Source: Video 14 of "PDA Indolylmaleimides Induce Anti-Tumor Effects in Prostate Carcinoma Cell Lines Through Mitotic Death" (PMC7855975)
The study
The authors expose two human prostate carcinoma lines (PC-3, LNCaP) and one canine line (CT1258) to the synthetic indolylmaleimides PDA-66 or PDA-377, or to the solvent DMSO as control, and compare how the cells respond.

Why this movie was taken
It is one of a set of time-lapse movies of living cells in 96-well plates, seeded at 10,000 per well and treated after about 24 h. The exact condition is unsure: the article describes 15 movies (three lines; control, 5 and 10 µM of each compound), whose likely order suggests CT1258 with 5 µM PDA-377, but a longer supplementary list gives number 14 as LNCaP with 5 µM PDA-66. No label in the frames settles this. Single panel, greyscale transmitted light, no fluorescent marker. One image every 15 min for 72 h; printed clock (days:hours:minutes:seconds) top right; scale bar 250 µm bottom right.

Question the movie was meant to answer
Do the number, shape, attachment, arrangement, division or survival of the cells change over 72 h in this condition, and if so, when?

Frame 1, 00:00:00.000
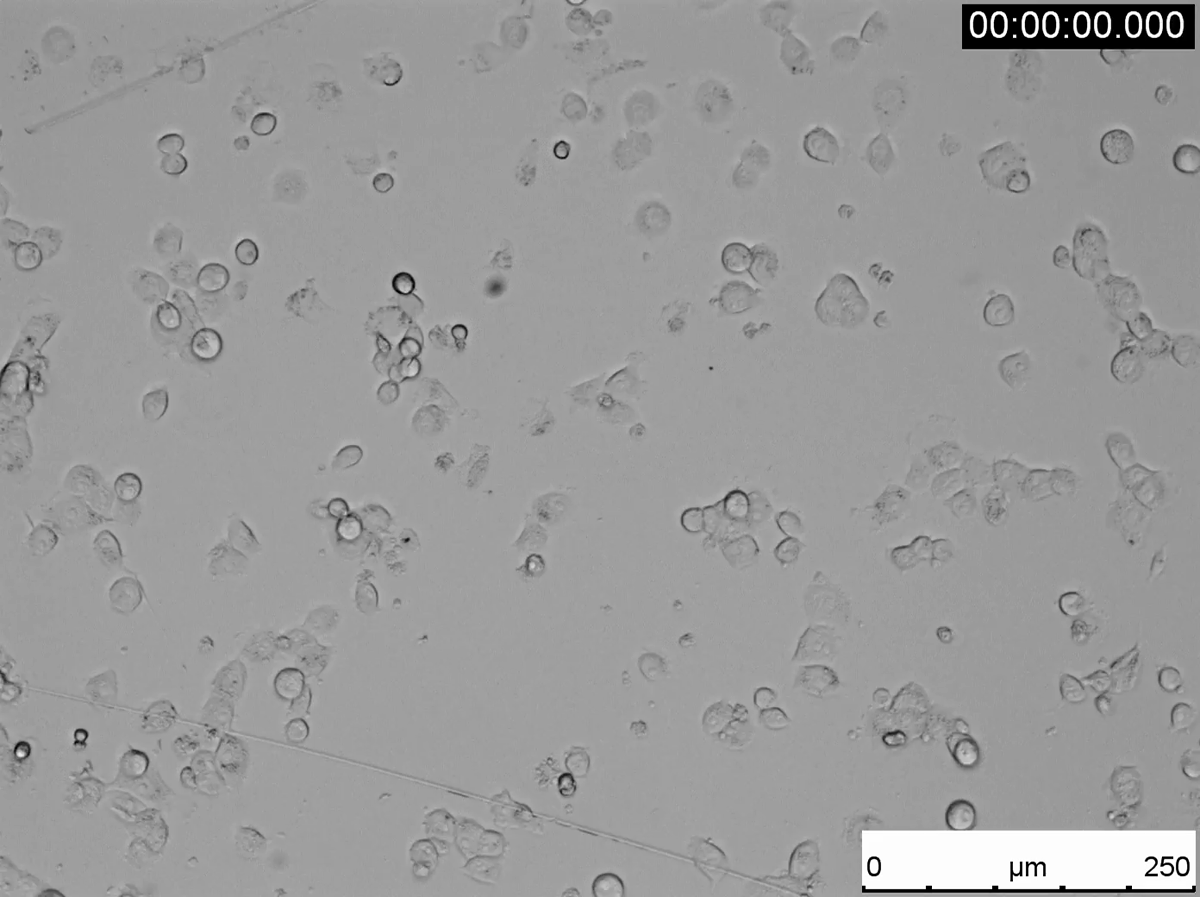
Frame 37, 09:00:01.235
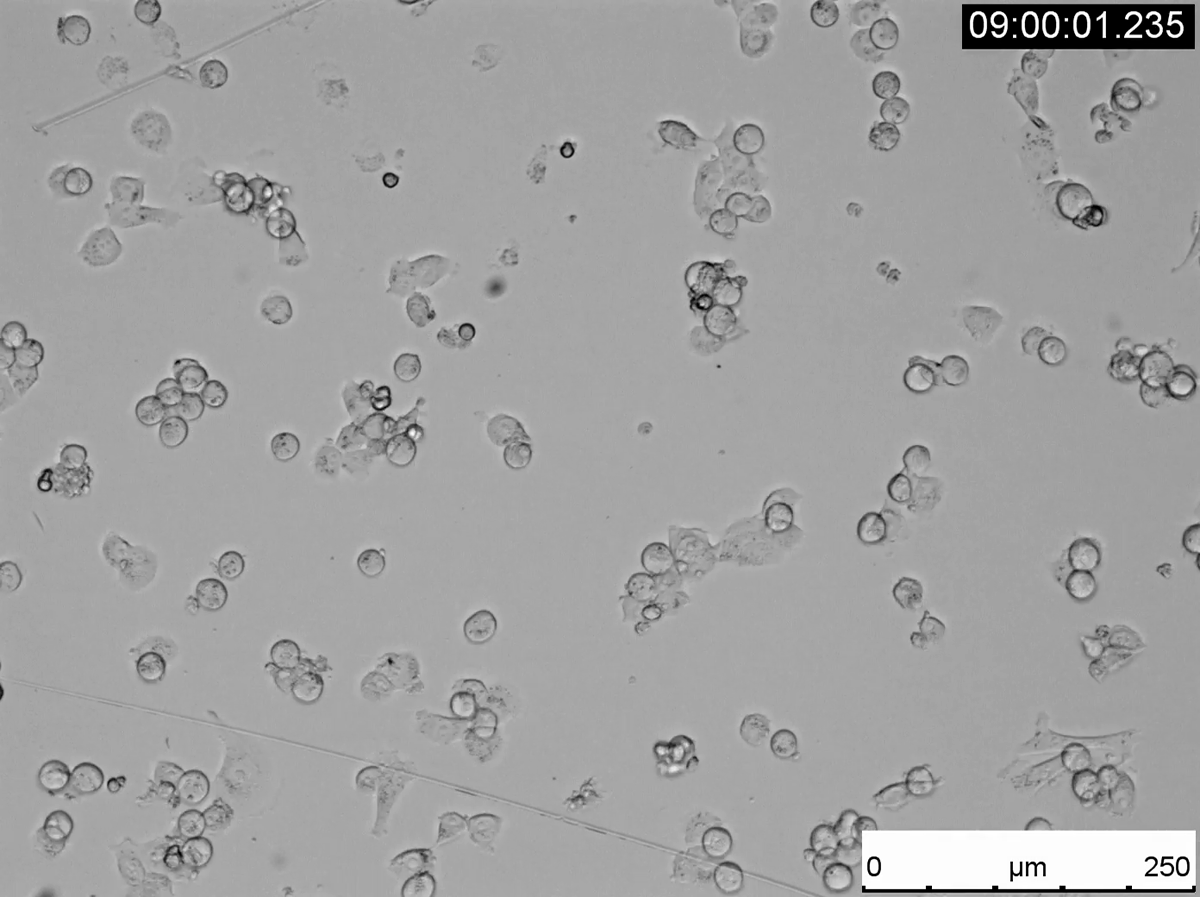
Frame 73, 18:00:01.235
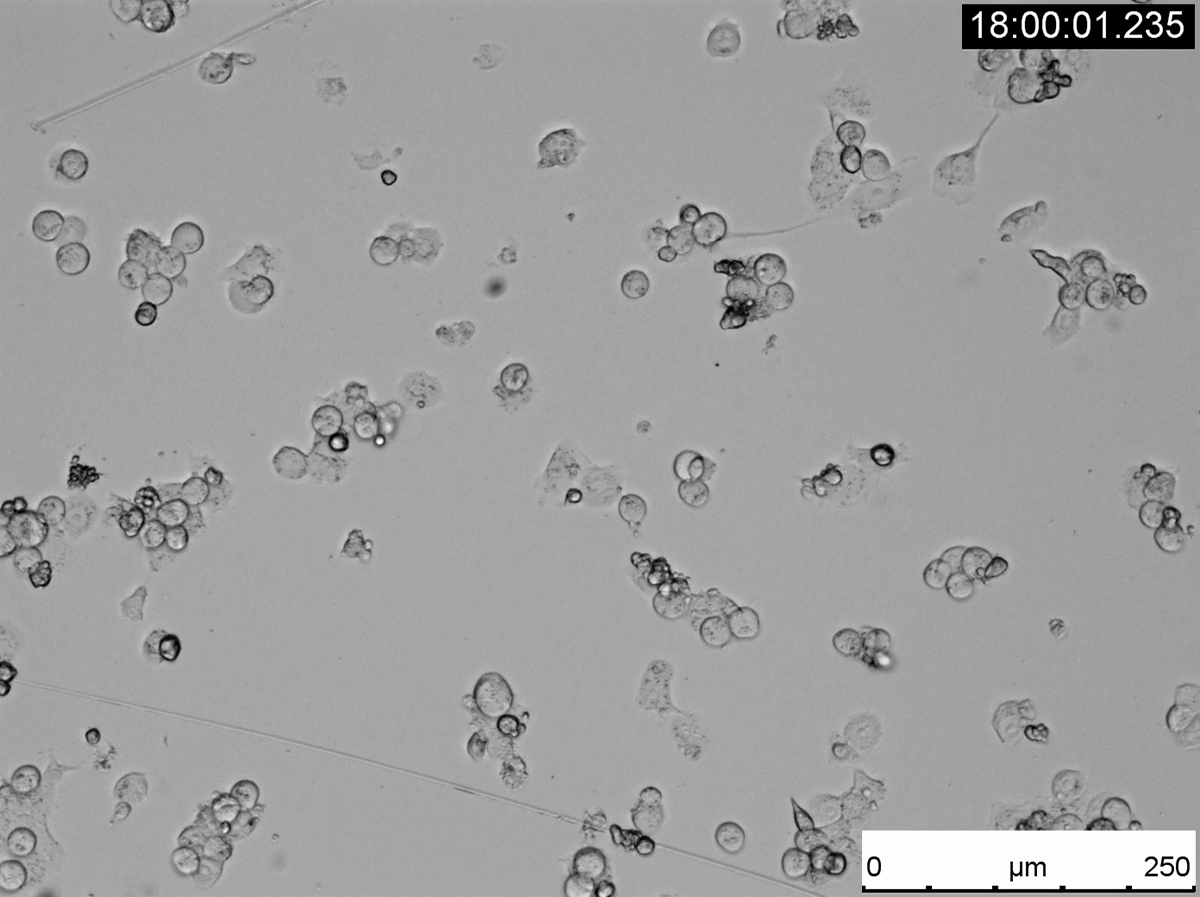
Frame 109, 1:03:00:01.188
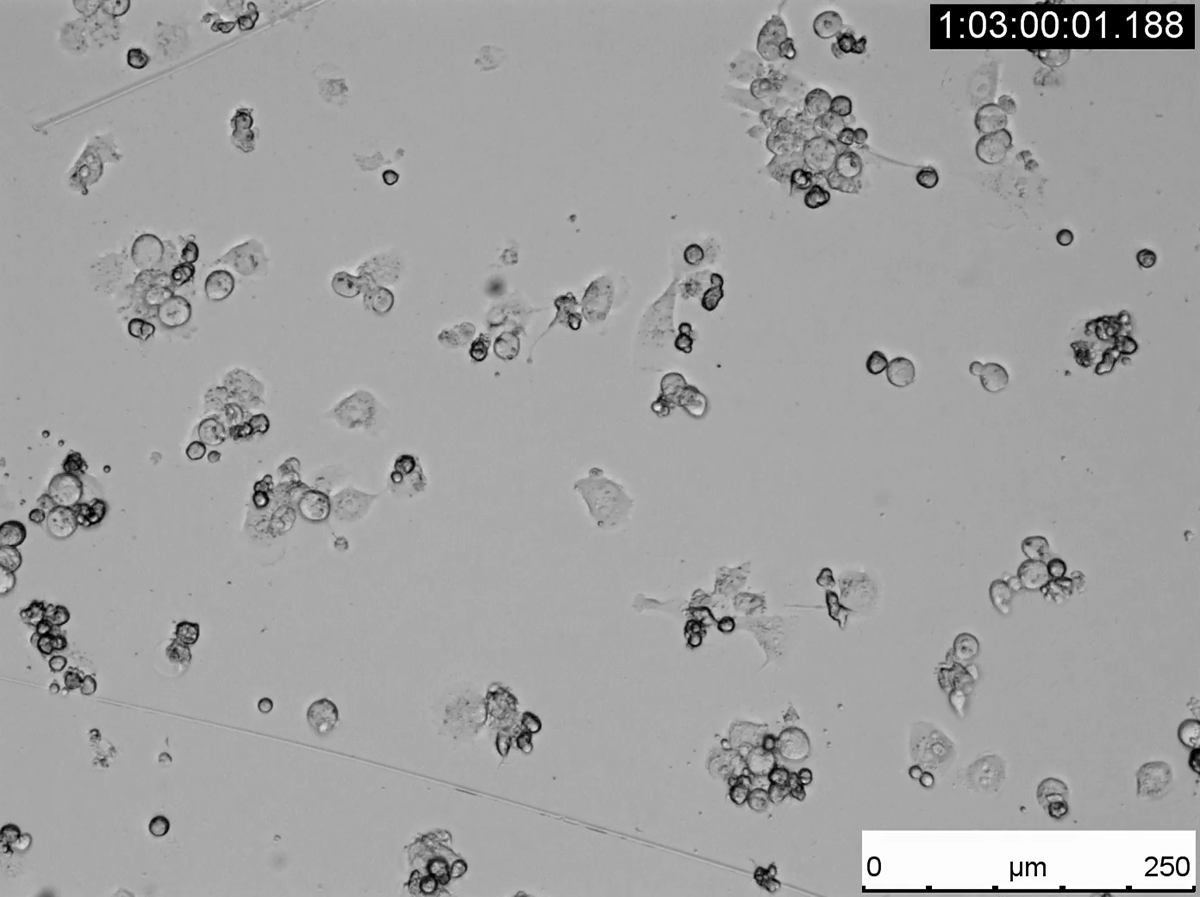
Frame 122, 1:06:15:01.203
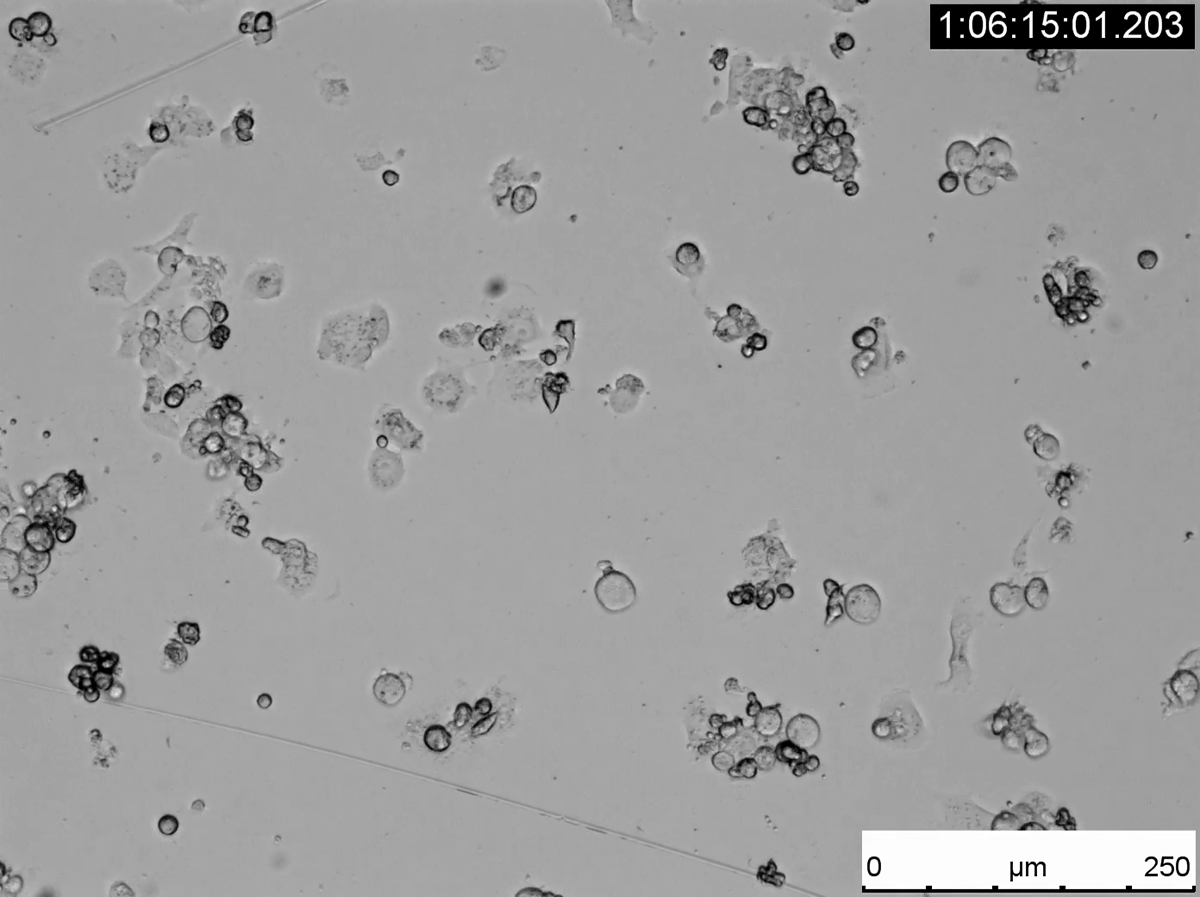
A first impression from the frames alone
Early rounding may be too fast to be mitotic arrest alone. Seen: most cells are flat at 0 h, whereas by 6-9 h spheres make up a large share, by eye perhaps a majority, of cells in the left region. Established: in an unsynchronised population, arrest can collect cells only as fast as they reach mitosis, so with a cycle of about a day only a minority should round in 8 h. Inference: either the cells were partly synchronised by seeding, or a second process such as adhesion loss or contractility rounds interphase cells too. Microtubule loss is known to raise RhoA contractility through GEF-H1. This is a direct test of the notes' mitotic reading.

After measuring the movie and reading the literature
Early rounding is near the expected division rate
Over 8 hours about half of the treated cells become spheres, a net gain of 51 to 62 among about 175 cells, close to the 41 to 53 that stopping every cell at division would give in a line that doubles in about 19 hours, so the movie does not require a second rounding process but cannot rule out a small one.

What cannot be tested comes first: the movie has no chromosome marker and no label, so no sphere is shown to be mitotic, and line and drug are inferred.

The observation is real. In Video 14, 33 of about 175 cells are round at 1 h and 95 of about 174 at 8 h, across the whole field. A circle detector agrees in trend, 30 to 81, though by it spheres stay just under half. Total number does not change, so flat cells become spheres.

The first reader judged this too fast for arrest alone. That depends on the cycle assumed. The 15 files fit an order in which Video 14 is CT1258 with 5 uM PDA-377 and Video_7 its control. Video_7 grows from about 89 to 121 cells in 8 h and 215 in 24 h, a doubling time of 18-19 h; a sister paper also calls CT1258 fast-proliferating. Complete arrest would then round 51-53 of 175 cells between 1 and 8 h, or 41 if cells already round are not cycling. The net gain was 51 by detector and 62 by hand. With sampling error near 6 and counting error near 10%, a second process is not needed.

The course is gradual: spheres fall in the first 45 minutes, then rise about 7.5 per hour. All five spheres I followed lasted over 4 h and two flattened again, whereas two round control cells divided in 30-45 minutes. This resembles single-cell work on tubulin-binding indoles, where entry into mitosis was unchanged and cells accumulated.

Several measurements lean the other way. The manual gain is 9-21 cells above prediction. A tracked crop gave 19 of 42 cells rounding in 8 h, where about 14 are expected. Spheres lost before 8 h were not scored, so true entry is higher. The control also gains round cells by 6 h, 7 to 42, so part of the rounding may follow handling. Video_15, probably the higher dose, shows no clean rise. Figure 3 shows only a modest 24 h fall in BrdU for this dose. Drug addition precedes frame 1 by an unknown time, so a step before the movie is possible. If the movie were slow LNCaP, the excess would be real.

The source paper reports rounding, slippage and death, but I saw no count of early rounding. This is an ordinary kinetic check, compatible with the authors' reading in this one movie; phospho-histone H3 at 4 and 8 h would decide the rest.

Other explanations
(a) Arrest plus a real second contribution: slow interphase rounding, partial synchrony, or rounding after handling (about 23%). For: every excess listed above, and the early rise in the control. Against: excess is within combined error on the 175-cell base; control growth to 8 h (36%) fits its own 24 h rate, so no strong division burst. (b) Interphase rounding through adhesion loss or RhoA as the main cause (about 7%). Against: a rapid direct effect should give an early step, while spheres fell and then rose slowly. Limits: the time between drug addition and frame 1 is unknown, so a step before the movie is not excluded; the 15 min rounding time in PMC10165398 is for Accutase-treated HeLa at room temperature. (c) Movie is slow-cycling LNCaP, making the excess real (about 8%): assumed 30-40 h doubling predicts 23-31. Against: the 15 files fit an order PC-3, LNCaP, CT1258 for PDA-66 (1-9) then PDA-377 (10-15); Video_11 resembles the PC-3 figure; Video_7 grows 2.4-fold in 24 h. No LNCaP control was opened. (d) Segmentation, focus or drift artefact: under 3%, checked by eye and manual count.

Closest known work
Nearest: PMC5386718 (opened in passages): tubulin-inhibitory indoles in HeLa with chromosome and tubulin markers; mitotic entry practically as in control, progressive accumulation, arrest often 10-20 h, some cells re-adhere. Same kinetic pattern; different compounds and cells. PMC7855975 (source, opened in passages): same cells and drugs, rounding, arrest, slippage and death, no early kinetics. PMC6888667 (opened in passages): FX-9 in the same lines, rounding then death or slippage; CT1258 fast-proliferating. PMC10165398 (opened in passages): interphase rounding after partial de-adhesion resembles mitotic rounding. PMC5085236 (opened in passages): PDA-66 and PDA-377 in canine lymphoma cells. GEF-H1/RhoA papers PMC8459596, PMC7399486, PMC2705188 seen as abstracts only. Left as new: only the count of early rounding in this one movie.

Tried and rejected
Automated sphere tracking for gross entries and exits: 185 tracks of 1.5 h or more, fragmented in clusters, not used for rates. First detector series gave no output and was rerun lighter. Detector comparison with Video_7 as a quantitative control: different (oblique) optics and rounded daughters are counted, so cell counts were used. Dose comparison with Video_15: inconclusive, many cells round at its first frame and total cells not counted. Total cells not counted in Videos 8, 11 or 12, so no entry-rate test there.

